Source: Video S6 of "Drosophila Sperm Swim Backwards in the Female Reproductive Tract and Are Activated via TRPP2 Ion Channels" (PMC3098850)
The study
The authors film fluorescent Drosophila melanogaster sperm inside the female reproductive tract, and compare wild-type males with males mutant for amo, which encodes a TRPP2-type ion channel, to ask what the channel does in sperm movement and storage.

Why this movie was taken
It shows wild-type sperm in the uterus and seminal receptacle (a female sperm storage organ). Males carried dj-GFP (sperm tails, green) and ProtB-DsRed (sperm heads, magenta here) and were mated to w1118 virgin females. The lower reproductive tract was dissected right after mating into buffered saline, and imaging began within five minutes after mating ended. Both colours were recorded simultaneously by fast confocal microscopy at 15 frames per second; the playback speed of this file is not stated. The file opens with a title card; the last frame is one two-colour panel. No clock, scale bar or organ labels are visible in the frames checked, so which region is uterus and which is receptacle is unsure.

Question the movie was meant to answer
How do wild-type sperm move in the uterus and seminal receptacle, and how are head and tail oriented relative to the direction of travel?

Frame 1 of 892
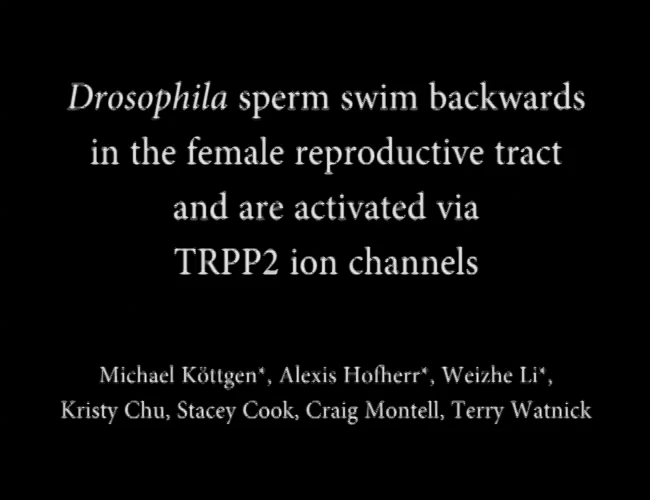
Drosophila melanogaster sperm are giant cells, known from other work to be nearly 2 mm long, almost all of it tail, with a needle-like head only about 10 µm long. ProtB-DsRed marks the head because protamine packs the sperm DNA in place of histones. Dj-GFP marks the tail, where Don juan protein lies along the mitochondrial derivatives running beside the axoneme. Dynein motors bend the axoneme into travelling waves. Waves running from head to tip would normally push a sperm head first, while waves running from tip to head would drive it tail first.

After mating, sperm lie in the uterus, and some must soon enter the seminal receptacle, a long, narrow, blind-ended tube, or the paired spermathecae. Earlier work found that amo mutant sperm can move but reach storage poorly, so the TRPP2-type channel, probably through calcium entry, may tune the beat. This wild-type movie sets the reference, using two-colour labelling to show which end leads.

No sperm are visible yet, as the frame is only a title card. Its claim that sperm swim backwards and are activated through TRPP2 is the authors' conclusion, still to be tested against head and tail movements; wild-type sperm alone cannot test the channel's role.

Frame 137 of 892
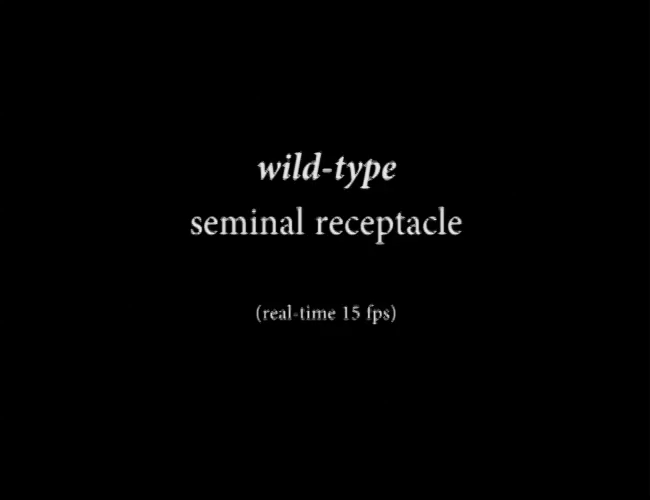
Sperm are still not in view, so the system has shown no behaviour yet. The cards do settle two uncertainties: the coming sequence is labelled as wild-type sperm in the seminal receptacle, with attention on tail movement, and as real time at 15 frames per second, so tail speeds should be readable as they occurred.

The location matters mechanically. The receptacle is a tube far narrower than a sperm is long, so tails there are probably folded or aligned along the lumen, and a bending wave would push against the wall and neighbouring tails as well as against fluid. A tail can therefore beat vigorously while the cell advances little, and only the displacement of a head will show which end leads. Waves faster than about 7 per second could appear slowed or even reversed at this frame rate, so apparent wave direction alone would be weak evidence for backward swimming.

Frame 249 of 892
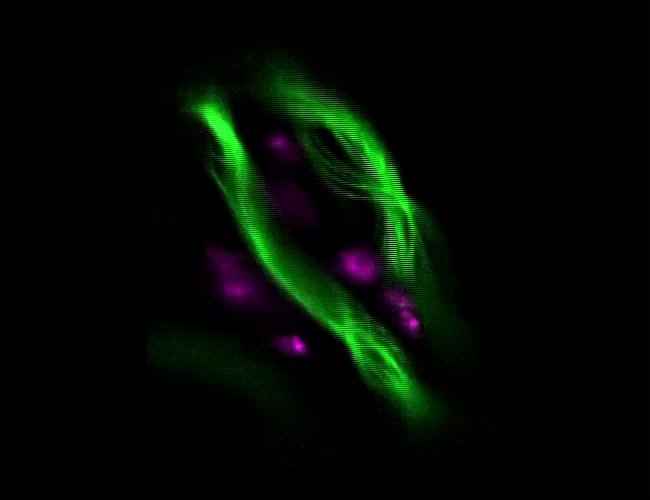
Sperm already occupy the seminal receptacle, and in one stretch their tails beat together as travelling waves. Dj-GFP shows many tails bundled lengthwise in two curved stretches, probably neighbouring loops of one folded tube. In the more arched, looser stretch, collective bends enter at the end beside the cluster of bright tissue patches and run to the opposite end, following one another at roughly 2 per second. Each bend gathers the tails into a thick strand, bows it across the lumen and lets finer tails splay behind, so the quick changes from splayed strands to a loop are phases of a beat. In the fuller stretch, strands cross and regroup at one end while the overall course holds. Dynein-driven bending explains this better than movement of the organ, with close packing probably coupling neighbours.

The direction needs caution: the fastest free tails from the uterus average about 13 Hz (PMC10786823), which at 15 frames per second would appear as about 2 per second running backwards.

The head-channel signal is in broad, stationary patches beside the bundles. Similar patches occur in the sperm-free receptacle of the authors' companion amo movie, so this is very likely autofluorescent female tissue. No needle-like head is clear yet, so the leading end cannot be read.

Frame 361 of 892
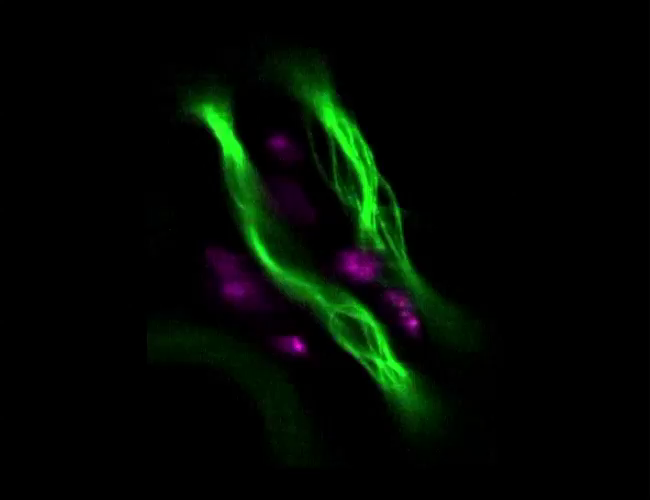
One sperm now clearly advances through the receptacle while its neighbours beat. A needle-like ProtB-DsRed head appears near the tapered end of the fuller bundle and glides along it toward the meshed end for about 1.7 s, covering several head lengths at a nearly steady pace before fading among the tails. A crowded lumen therefore does not prevent progress. As the head reaches mid-bundle, a fine tail strand lies ahead of it and leads on into the mesh, which fits tail-first travel, but neighbouring tails lie on both sides and the strand cannot be proved to be its own.

In the looser stretch, about 14 collective bends pass in 7.5 s, almost 2 per second, nearly all running away from the end beside the bright tissue patches. They speed up to about 2.5 per second midway, then slow, and the train stalls in the last fraction of a second with a thick strand held bent toward the neighbouring bundle. Free space there probably allows wide bends, whereas crowding limits the fuller bundle to crossing and regrouping strands. At 15 frames per second a faster beat could still masquerade as this rhythm or reverse its apparent direction; the head's small, regular steps are not open to that doubt.

The autofluorescent patches stay fixed, which again favours axonemal bending over organ contraction.

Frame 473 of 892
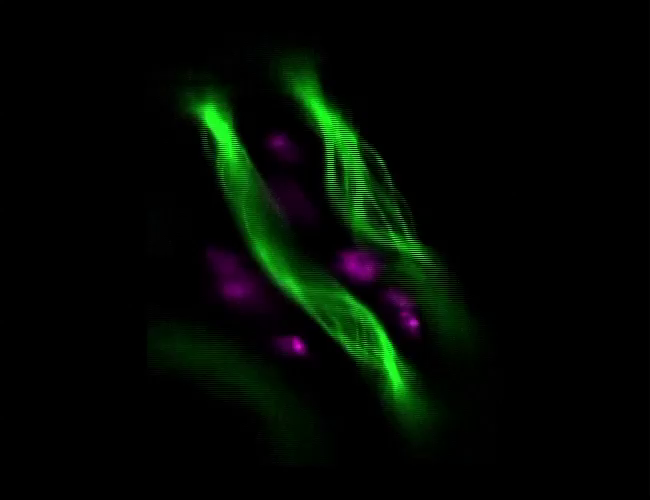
The sperm in the looser stretch stop their collective beat and then restart it. For a little over 2 s the tails stay gathered in a thick strand held bent toward the neighbouring bundle, with only fine tails shifting. Waves then resume, running the same way as before, away from the end beside the bright tissue patches. Several bends pass at up to 2 per second, the rhythm slackens for over a second, and it picks up again before the interval ends. The tails pause and resume together, so something shared probably sets the rhythm, either mechanical coupling between packed tails or a common signal such as calcium; the movie reports neither. An apparent pause could also arise if the true beat came close to the recording rate.

In the fuller stretch, the internal loop closes and strands regroup while the outline holds, consistent with crowding limiting sideways bending. No moving head appears there now. A pale streak along its inner margin keeps its place and fits autofluorescent receptacle wall better than a head. The thick strand of the looser stretch fades beside the adjacent tissue patch, so the path probably turns out of focus there. No sperm visibly advances in this interval, so it adds nothing on which end leads.

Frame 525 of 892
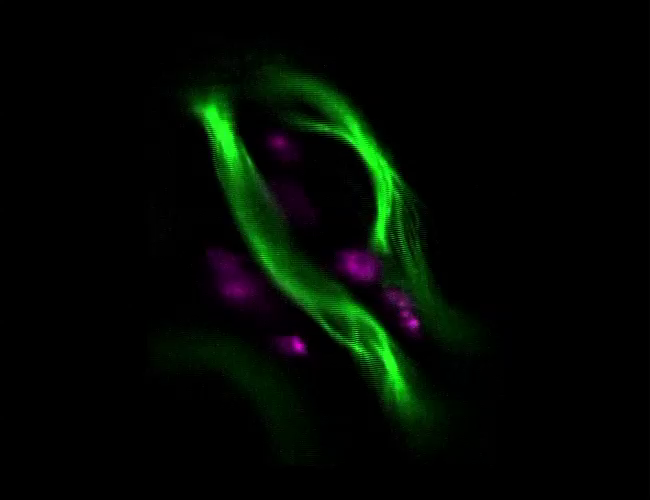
The sperm in the looser stretch let their collective beat run down a second time. The last clear bends cross the stretch within about the first half second. For the remaining 3 s or so the group drifts slowly, the tails settling into a thick strand that deepens into an outward arch, while fine tails still shift and some peel away on the inner side. Sideways movement falls to roughly a quarter of what it was during the wave train. The arch is therefore a slow relaxation of the whole group with little large-scale beating on top, unless the true beat has drifted close to the recording rate and only looks still. Active beating here comes in bouts separated by pauses. That could reflect packed tails jamming against wall and neighbours, or regulation of the axonemes; the movie cannot separate these.

The thick strand again ends beside the same tissue patch, consistent with a fixed turn of the path out of focus.

The fuller bundle keeps its course while strands still cross at one end, so motility has not ceased in the receptacle as a whole, and the tissue patches stay fixed. No head is seen travelling in this interval.

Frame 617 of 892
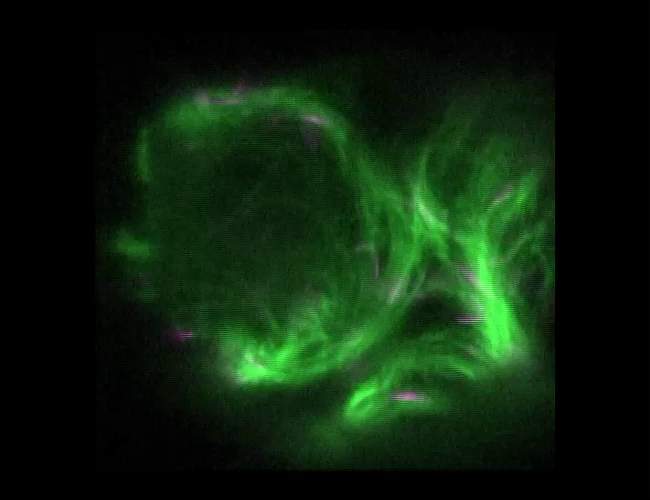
Sperm in the uterus form a loose, tangled mass rather than the lengthwise bundles of the receptacle. This is a separate clip, labelled uterus and real time, so it does not show sperm moving between organs. Dj-GFP tails curve around a rounded, dimmer region and cross beside it into thick strands and loops. The wider lumen probably lets these very long tails coil and turn. Faint strands within the dim region suggest that it holds sparser or out-of-focus tails, though ejaculate material could also displace them.

ProtB-DsRed marks many slender, needle-like heads scattered through the mass, a number of them lying along neighbouring tails. With so many heads, and sparser tails in places than in the receptacle, travel should be easier to follow here. A few heads have combed edges while others look smooth in the same frame, hinting that some move faster, but one frame cannot show whether they advance or merely swing, or which end leads.

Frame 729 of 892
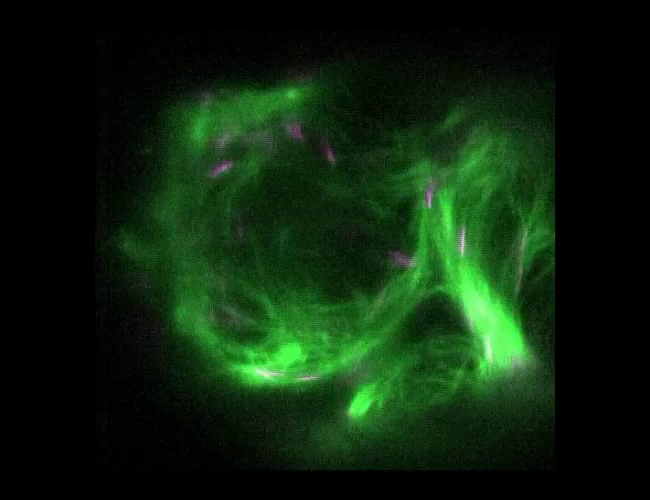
Sperm in the uterus swim actively through the mass while parts of it stay anchored. Many ProtB-DsRed heads can be followed from frame to frame. They move at very different rates, typically a little over one head length per second and at most about four, and the travelling ones slide mainly along their own long axis, as cells pulled or pushed by their tails would, rather than swinging sideways. In one clear case, a head glides about three of its own lengths toward the small bright tail cluster and merges with it. For about half a second, while it crosses dark surroundings, a dj-GFP strand runs from its front end toward the cluster and little lies behind. That fits tail-first travel, though a neighbouring tail could happen to line up.

Heads also cross the dim region, so sperm do enter it, which weakens the idea that ejaculate simply excludes them. The dj-GFP tails around it change over about 7.5 s from a narrow rim to a broad band on one side, while the rim nearest the thick bundle's free end opens; changing focus or wall movement could contribute. The thick bundle keeps one end in place as the rest splays, hooks outward and straightens again, so its tails probably bend together about a crowded region.

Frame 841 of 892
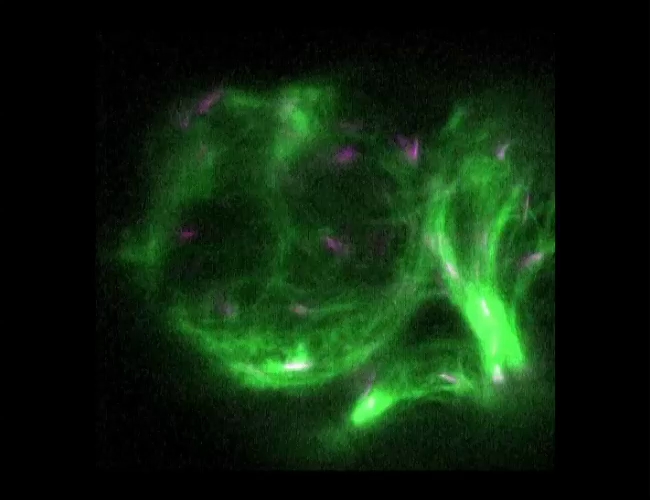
The sperm mass in the uterus reorganizes around an almost fixed framework while individual sperm move at very different rates. The broad dj-GFP band along the outer side of the dim region thins. Tails then gather at its upper edge and, over about 2–3 s, extend inward until a diffuse strand crosses the region and splits it into two lobes. Many tails are probably being drawn together collectively, though a focus shift could contribute, and simple circulation around one rim would not produce it.

The thick bundle keeps its base, but its free end opens into two arms late on, as if neighbouring tails lost their coupling. Tails also link the small bright cluster to the bundle's base.

ProtB-DsRed heads in this bundle do not all behave alike. At its inner free end one head, followed without a break for about 4.5 s, creeps little more than one head length. Early on, another slides along the bundle toward its base at about two head lengths per second until the dense tails hide it. Packing therefore does not by itself stop sperm; some may be held by neighbours or wall while others slip between them. Heads in the open region keep travelling too. The dense tails beside these heads do not show which end leads.

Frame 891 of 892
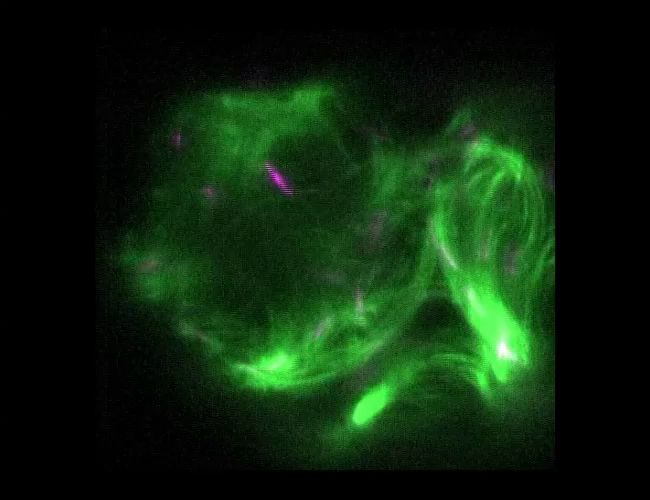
The uterine sperm mass keeps rearranging without emptying. Over about 3.3 s, the strand dividing the open region dissolves and the two lobes merge, while the tails that fed it spread into a diffuse dome at the upper edge. That compartment was therefore a transient gathering of tails, not lasting structure, unless the focal plane moved. In the thick bundle, the base holds while the splayed arms curve over into an open loop, consistent with long tails buckling or bending together.

ProtB-DsRed heads move unequally. A head in the bundle's inner arm, followed through about the first 2 s, shifts by less than its own length, whereas heads beside the bundle cross toward the outer band at about one head length per second. Two of these can be followed for over 2 s, and for about 1 s three keep their arrangement as they go. Their travel is real, but moving in company means shared flow or tail coupling could carry them as well as swimming. In the last fraction of a second another head comes into focus in the open region.

None of these heads can be joined securely to its own tail, so this interval shows travel but does not tell which end leads.

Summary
Drosophila sperm are driven by dynein bending of very long axonemes, and the surrounding organ appears to govern how far those bends develop. After title cards, the receptacle clip (about 15–35 s of film, frames 227–525) shows dj-GFP tails bundled lengthwise in two stretches, probably loops of one tube. In the looser stretch, collective bends travel along the bundle in one apparent direction at about 2 per second, pause for over 2 s (about frames 357–397), resume, and fade again after about frame 482. In the fuller stretch, strands cross and regroup while the course holds, and one ProtB-DsRed head glides along it for about 1.7 s (frames 257–283).

The separate uterus clip (about 41–59 s, frames 617–891) shows a tangled mass with many heads. Some slide along their long axes at up to about four head lengths per second, while others barely move. Tails redistribute around an open region, draw a strand across it by about 56 s, then lose it within the last 3 s. A thick bundle keeps its base while its free end splays and curls. The clip order is not a migration sequence.

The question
The movie answers well how wild-type sperm move. In the receptacle, packed tails beat in collective bouts, and at least one sperm makes real progress among them. In the uterus, heads travel mainly along their own axis at very unequal speeds (frames 617–891), so beating and progress are not the same thing.

Orientation is only partly answered. In the uterus, one head gliding across dark surroundings has a tail strand running from its front end and little behind (frames 679–687). In the receptacle, a strand lies ahead of the travelling head (about frames 277–283). Both favour tail-first travel, but a neighbouring tail could explain either, and most heads lie among too many tails to tell. The authors' companion movie of a single wild-type sperm in a receptacle does show the tail leading and the head trailing. Wave direction is weaker evidence: the fastest free tails average about 13 Hz (PMC10786823), which at 15 frames per second would look like about 2 Hz reversed. The role of amo cannot be judged from wild type alone; in the companion amo movie the receptacle contains no sperm, but shows similar tissue autofluorescence.

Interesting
First, receptacle tails beat together, stop together and restart. They may be coupled mechanically or share a signal such as calcium. I am confident that the pattern changes together, less that the beat truly stops, because a beat near the frame rate would look still. Filming above 60 frames per second with a calcium reporter in the tail would tell.

Second, one head passes through a full receptacle bundle while the bundle's outline barely changes. Tail-first sperm may thread between neighbours instead of pushing them aside. The passage is certain, the threading a guess. Labelling a small fraction of sperm in both head and tail would show how they slip past.

Third, in the thick uterine bundle one head creeps about one length in 4.5 s (frames 731–799) while another slides toward the base at about two lengths per second (frames 723–747). Some sperm may be held by neighbours or wall, perhaps near a duct opening. The difference in speed is clear; the duct is a guess. Label the tract wall and follow individual heads to see whether they stay, leave or enter storage.

